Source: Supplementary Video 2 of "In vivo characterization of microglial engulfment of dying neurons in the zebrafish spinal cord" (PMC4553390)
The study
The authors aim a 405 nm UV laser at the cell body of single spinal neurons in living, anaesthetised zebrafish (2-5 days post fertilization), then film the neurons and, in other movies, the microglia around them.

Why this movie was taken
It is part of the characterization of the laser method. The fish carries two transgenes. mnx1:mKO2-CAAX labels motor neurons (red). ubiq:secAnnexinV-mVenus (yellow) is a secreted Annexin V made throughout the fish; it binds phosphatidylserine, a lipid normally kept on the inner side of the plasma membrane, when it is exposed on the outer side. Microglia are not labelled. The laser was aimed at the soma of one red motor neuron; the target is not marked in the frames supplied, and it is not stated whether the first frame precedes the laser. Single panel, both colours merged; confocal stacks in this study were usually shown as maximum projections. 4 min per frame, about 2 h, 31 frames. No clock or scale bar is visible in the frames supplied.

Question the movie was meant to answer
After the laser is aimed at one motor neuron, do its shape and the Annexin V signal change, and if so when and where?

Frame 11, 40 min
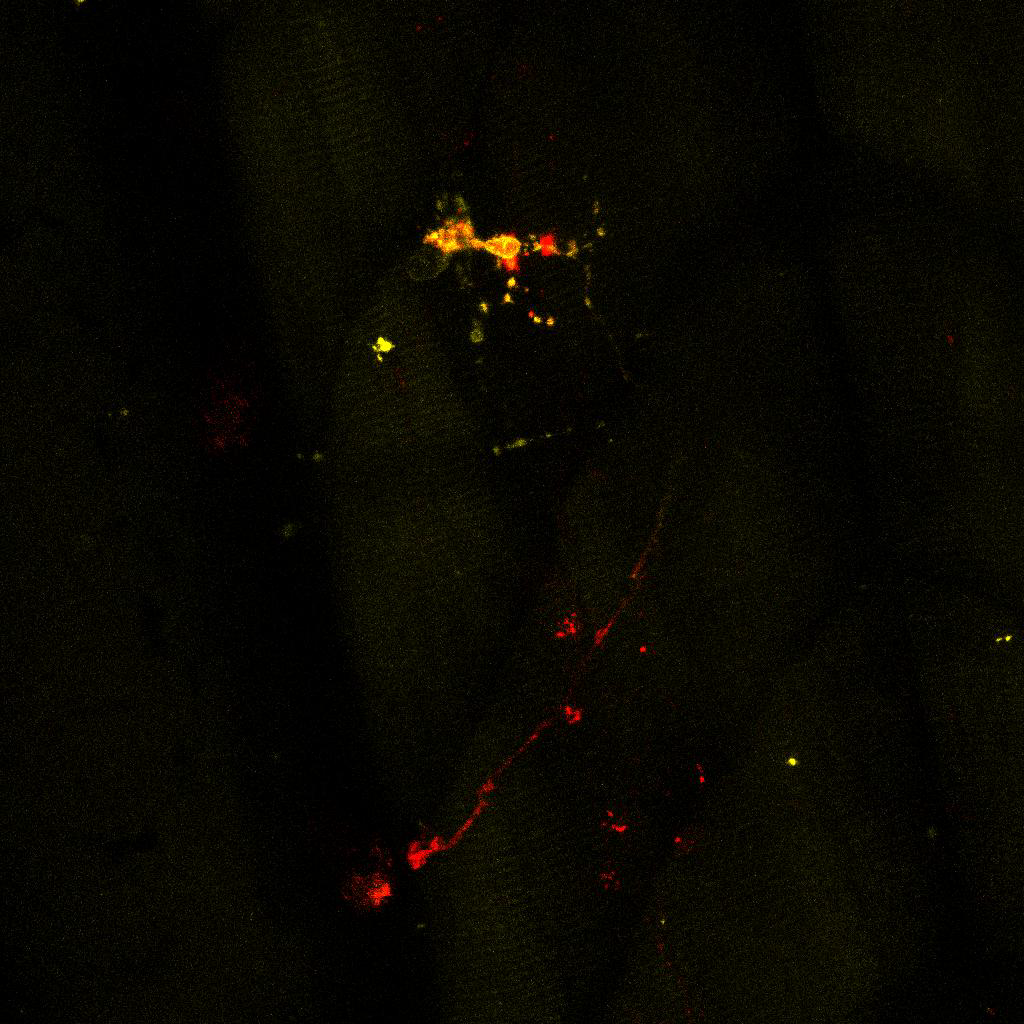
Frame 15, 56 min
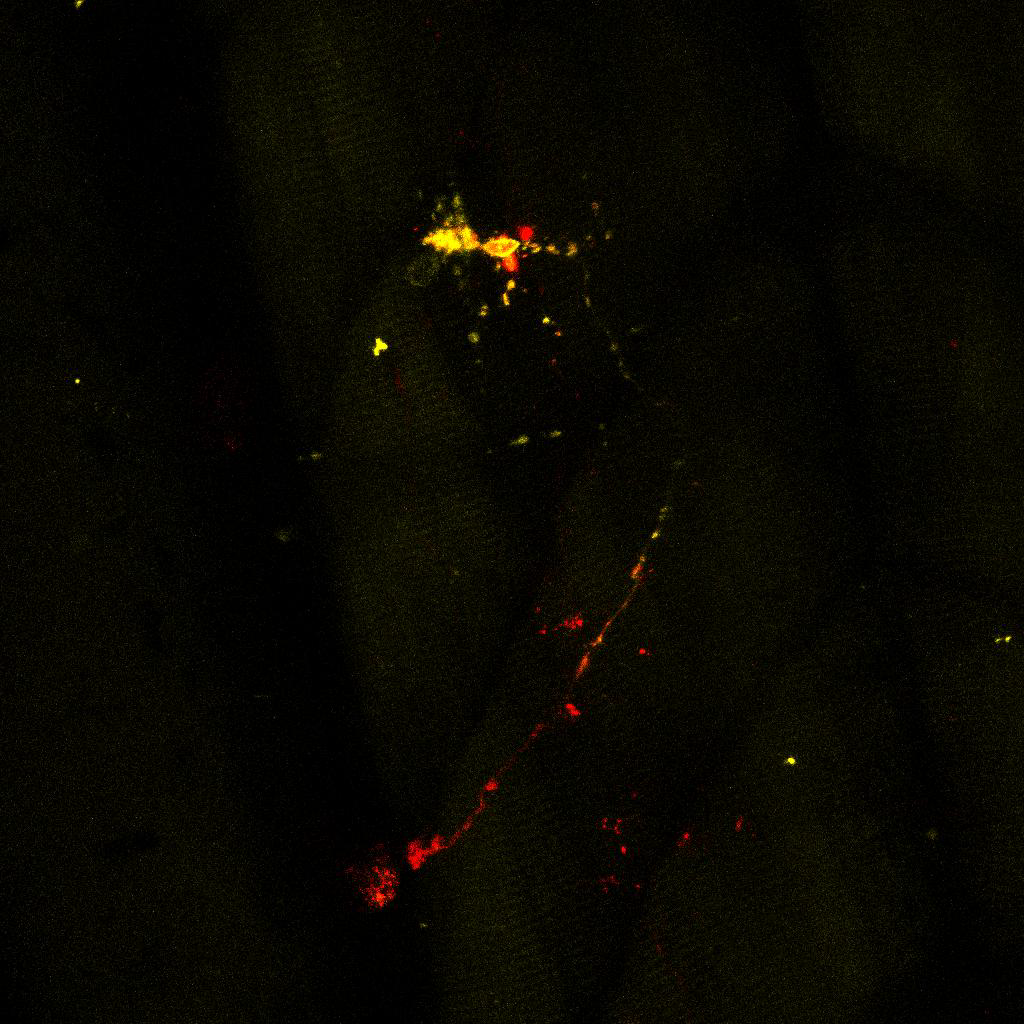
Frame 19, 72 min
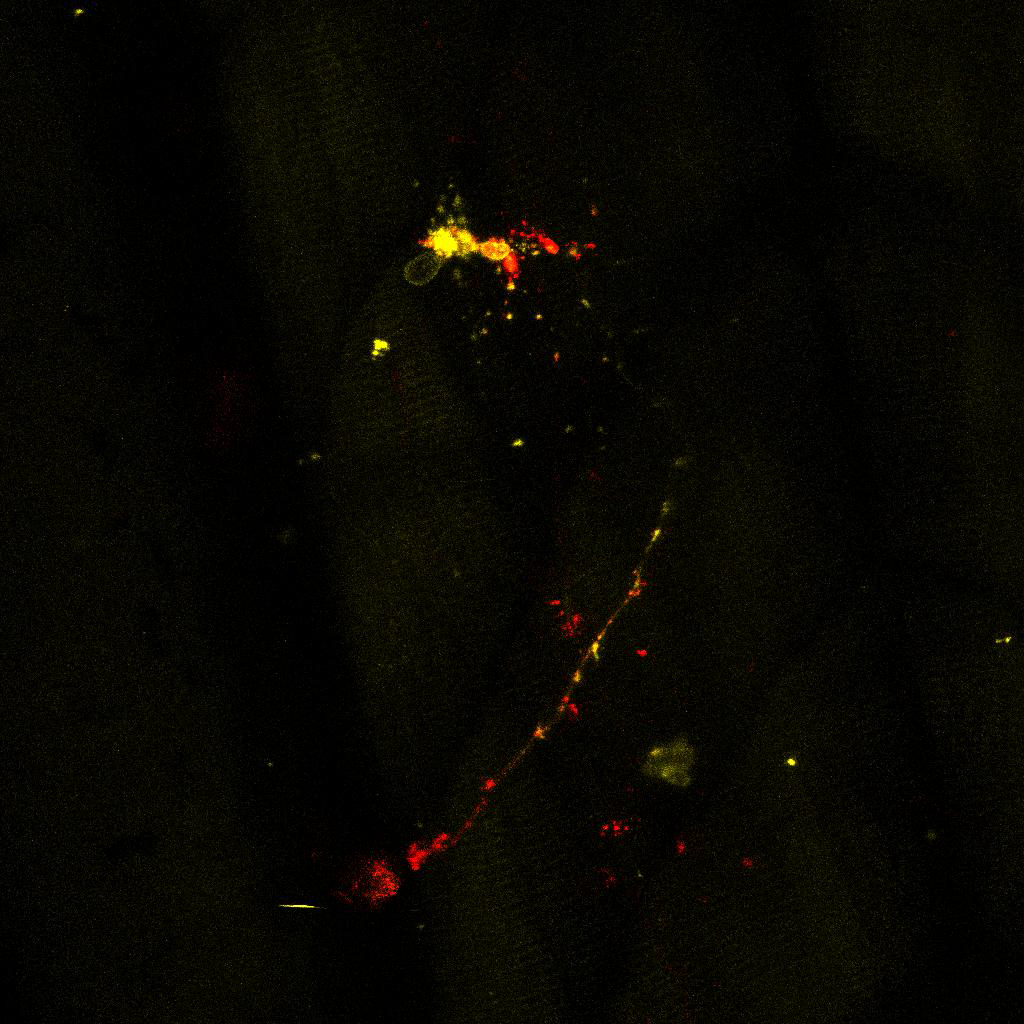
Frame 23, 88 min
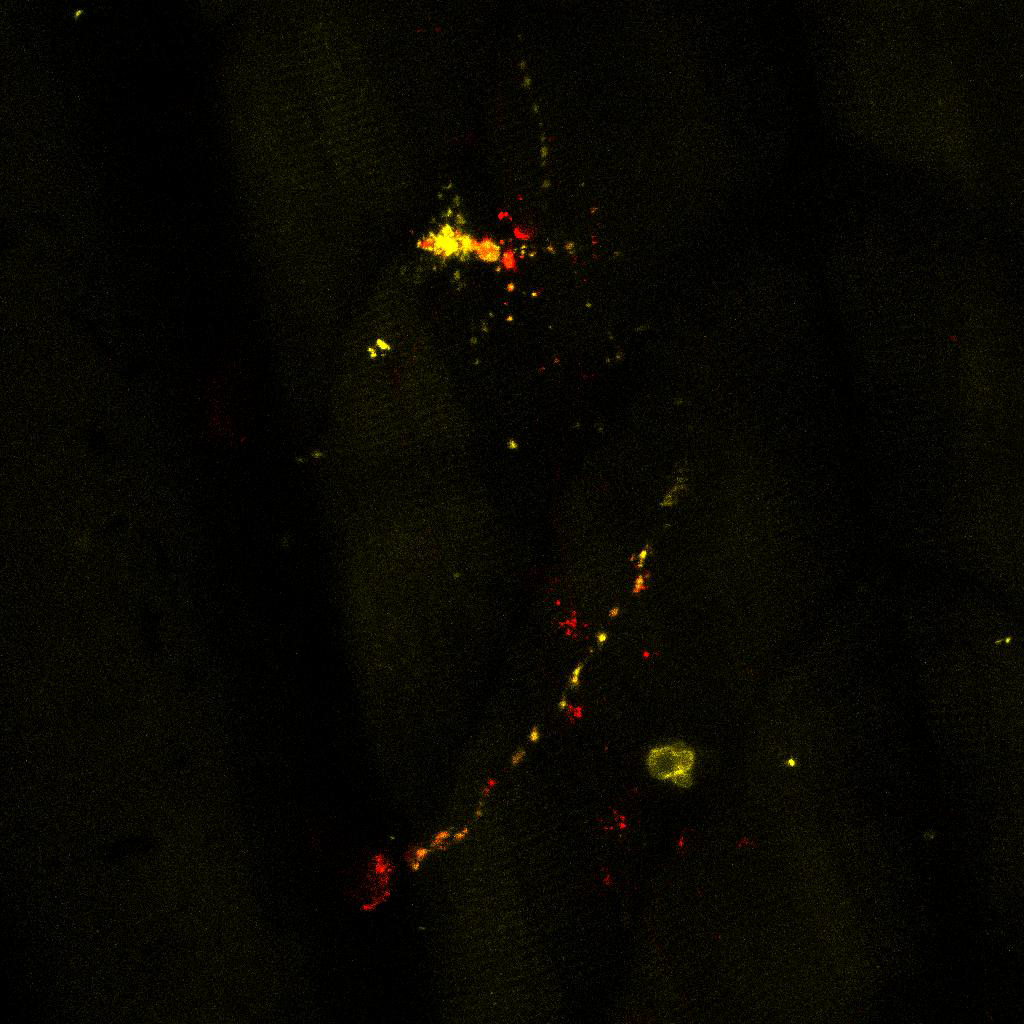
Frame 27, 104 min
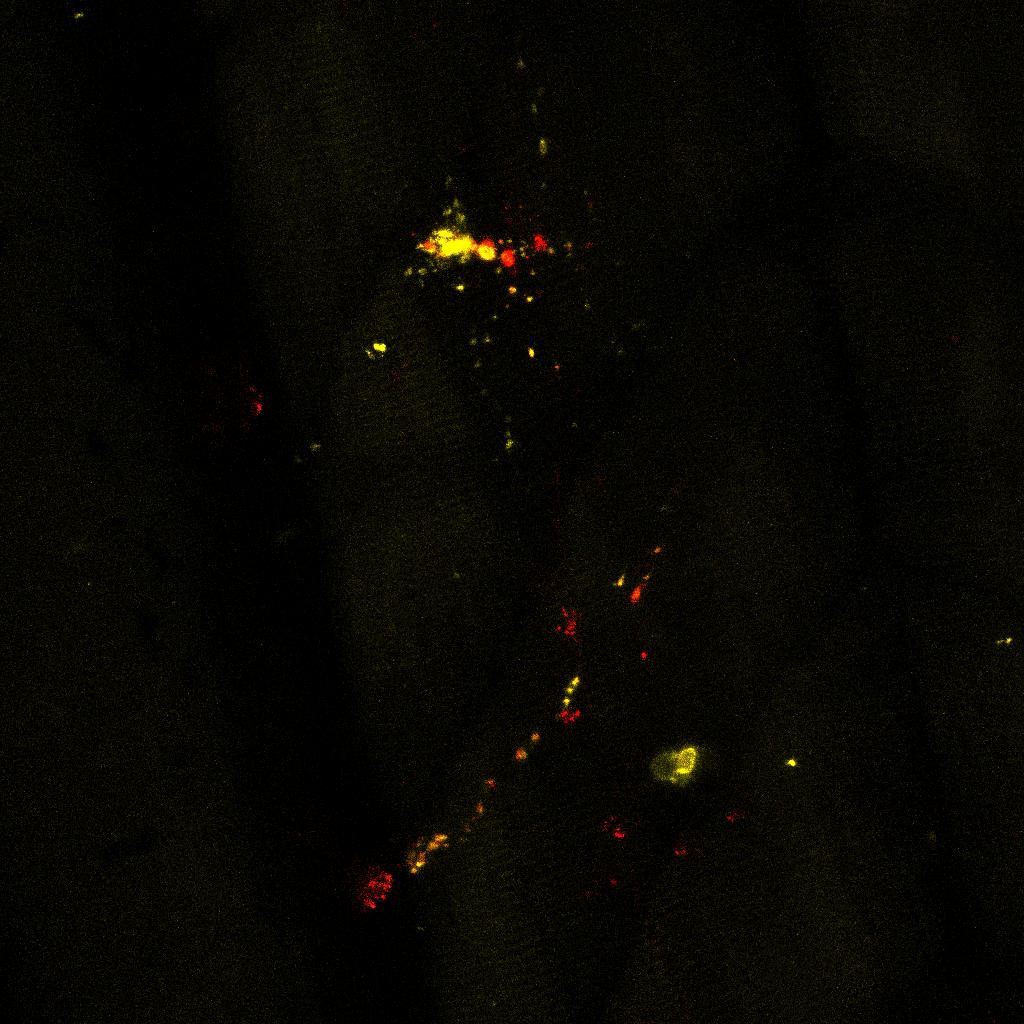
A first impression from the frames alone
An Annexin V-poor mKO2 clump travels toward the soma, then outward as granules, then lies near the soma again. Seen: the swollen arbor tip shifts toward the soma from about 28 to 56 min and moves off the line of beads. It spreads outward as granules at 64-80 min, and similar material lies close to the soma from 84 min, while neighbouring Annexin V beads stay put. Inference: the reversals and independence from fixed beads fit carriage inside an unlabelled cell better than passive retraction. The clump was poor in Annexin V from the start, so acid quenching of previously bound mVenus is not needed. It may have been taken up, or sealed off, before exposing phosphatidylserine. Identity across frames is not certain.

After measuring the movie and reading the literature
Red clump shuttles along a dying motor neuron
In one movie, a bright red clump on the outer branch of a laser-hit motor neuron stayed put for about half an hour and then moved toward the cell body past fragments that stayed in place, possibly carried by an unlabelled scavenger cell that the movie cannot show.

The test that would settle the cause cannot be run: this fish has no labelled microglia, no carrier cell is visible, and there is one clump in one movie.

What is seen is clear for the first leg. After the laser hits the motor neuron's cell body, its thin branches become beads that turn Annexin V-positive and stay in place. A round, saturated red body about 25 um out along the arbor stays still for 28 minutes, then moves about 12 um toward the soma over the next 28 minutes and leaves the line of beads by 10-15 px. Five fixed landmarks wander only a few pixels, with rms steps of 0.6-2.7 px, and none of 10 other well-tracked red objects moved more than 31 px. Red pieces then appear farther out at 64-80 min, near the soma at 84 min, out of focus by 100 min, and near the soma again from 108 min. Whether these are one object is uncertain.

The clump is poor in Annexin V whenever it is clear of other structures (green/red 0.03-0.09). Against this, sampling by red alone shows green over it rising to 0.26-0.30 at 28-32 min. The green channel shows an Annexin V-positive strand running beside the clump, and the green stays behind when the clump leaves, so the strand is the simpler source. Brief binding followed by quenching is not excluded.

My best guess is carriage by an unlabelled microglia or macrophage, about 55%. Labelled microglia in Video 3 carry cargo along a process, and the authors infer unlabelled microglia in about 60% of ablations. Against it, the inward run is slow (0.05-0.79 um/min) compared with reported microglial movement (1.5-2.7 um/min), and recoil of a cut branch could explain that leg alone. The clump was already there at time zero, so neither uptake nor its timing relative to phosphatidylserine exposure is shown.

The paper does not describe this. Figure 4 shows the clump but marks only Annexin V; Figure 5 and Supplementary Figure S1 show other experiments. The nearest papers opened are PMC6096729, where labelled microglia ingest dying spinal motor neurons but were never seen to eat degenerating axons, and PMC9674339, where brain microglia carry phagosomes from branch tips to the cell body. What remains new is a single example of an Annexin V-poor piece moving past fixed Annexin V-positive fragments: a real movement whose carrier and origin are unproven. Labelled microglia, unsaturated red and pre-laser imaging would decide.

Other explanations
1. Passive recoil of a cut branch or swelling, about 0.2. FOR: the first run is smooth and slow, starts as the local neurite turns Annexin V-positive (24-32 min) and mostly slows with time (0.74 to 0.05 um/min, then 0.73). AGAINST: it passes beads that do not move, leaves their line, and material then goes outward.

2. Several fragments moving, appearing or changing focus, mistaken for one shuttling clump, about 0.2. FOR: 4 min sampling, maximum projection, 6-10 pieces at 64-76 min, loss at 92-100 min. AGAINST: at 28-56 min a single object moves in small overlapping steps.

3. A carrier already loaded with red debris before the laser, about 0.15, counted inside the 0.55. FOR: the clump is round and Annexin V-poor from frame 1, with a separate strand beside it; one distant red granule may have moved (669,700 at 36 min to 702,779 at 40 min, linked by position only); a fuzzy red cluster at the left edge changes shape. AGAINST: 0 of 10 well-tracked distant red objects moved more than 31 px, so mobile red debris is not shown to be common.

4. Drift, bleaching or display artefact, under 0.03.

5. Acid quenching of Annexin V-mVenus. The first reader called it unnecessary. Red-only sampling shows green over the clump rising to 0.30 at 32 min and 0.09 at 36 min. The neighbouring strand and beads explain this more simply, since green stays with them, but transient binding followed by loss is not excluded.

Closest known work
PMC6096729 (opened by keyword; same group, UV-killed spinal motor neurons): labelled microglia ingest TDP-43 with the dying neuron in 3 experiments, and fluorescence vanishes within 4 min in the phagosome; it cites tectum work that phagocytosis usually precedes Annexin V binding. Same: tissue, injury, possible uptake of Annexin V-poor material. Differs: microglia labelled, cell-body uptake, and no phagocytosis of degenerating axons ever seen.

PMC9674339 (opened by keyword): zebrafish tectal microglia form phagosomes at branch tips and transport them to the cell body. Same: directed carriage of neuronal cargo. Differs: carrier labelled, cargo includes secA5-marked dying neurons.

PMC10023159 (opened by keyword): C. elegans neuronal vesicles are engulfed and the phagosome breaks into smaller vesicles. Same: clump to granules. Differs: species and hours-long timescale.

PMC4553390 (source paper, Video 3 and Fig. 5 opened): Annexin V-positive cargo transported inside labelled microglia. Differs: here cargo is Annexin V-poor and the carrier unseen.

PMC6214901 (search result only): phosphatidylserine exposure can be decoupled from axon degeneration.

Left as new: one example of an Annexin V-poor piece of, or on, a motor neuron's outer arbor moving past fixed Annexin V-positive beads.

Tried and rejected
Drift, duplicated frames and fading: rejected. A first tracking window cut at y=240 truncated the clump and was redone. Selecting clump pixels by red minus green biased green low; redone by red alone, which weakened the claim of constantly low Annexin V at 20-32 min. My earlier point that distant red granules commonly move was tested and not supported: 0 of 10 long tracks exceeded 31 px, with fast movers untestable. Mass conservation untestable because red is saturated. No halo or shadow of a carrier cell found at high gain. One bead-centroid control (385,420) returned no value and is not used. Two literature searches gave nothing directly usable.

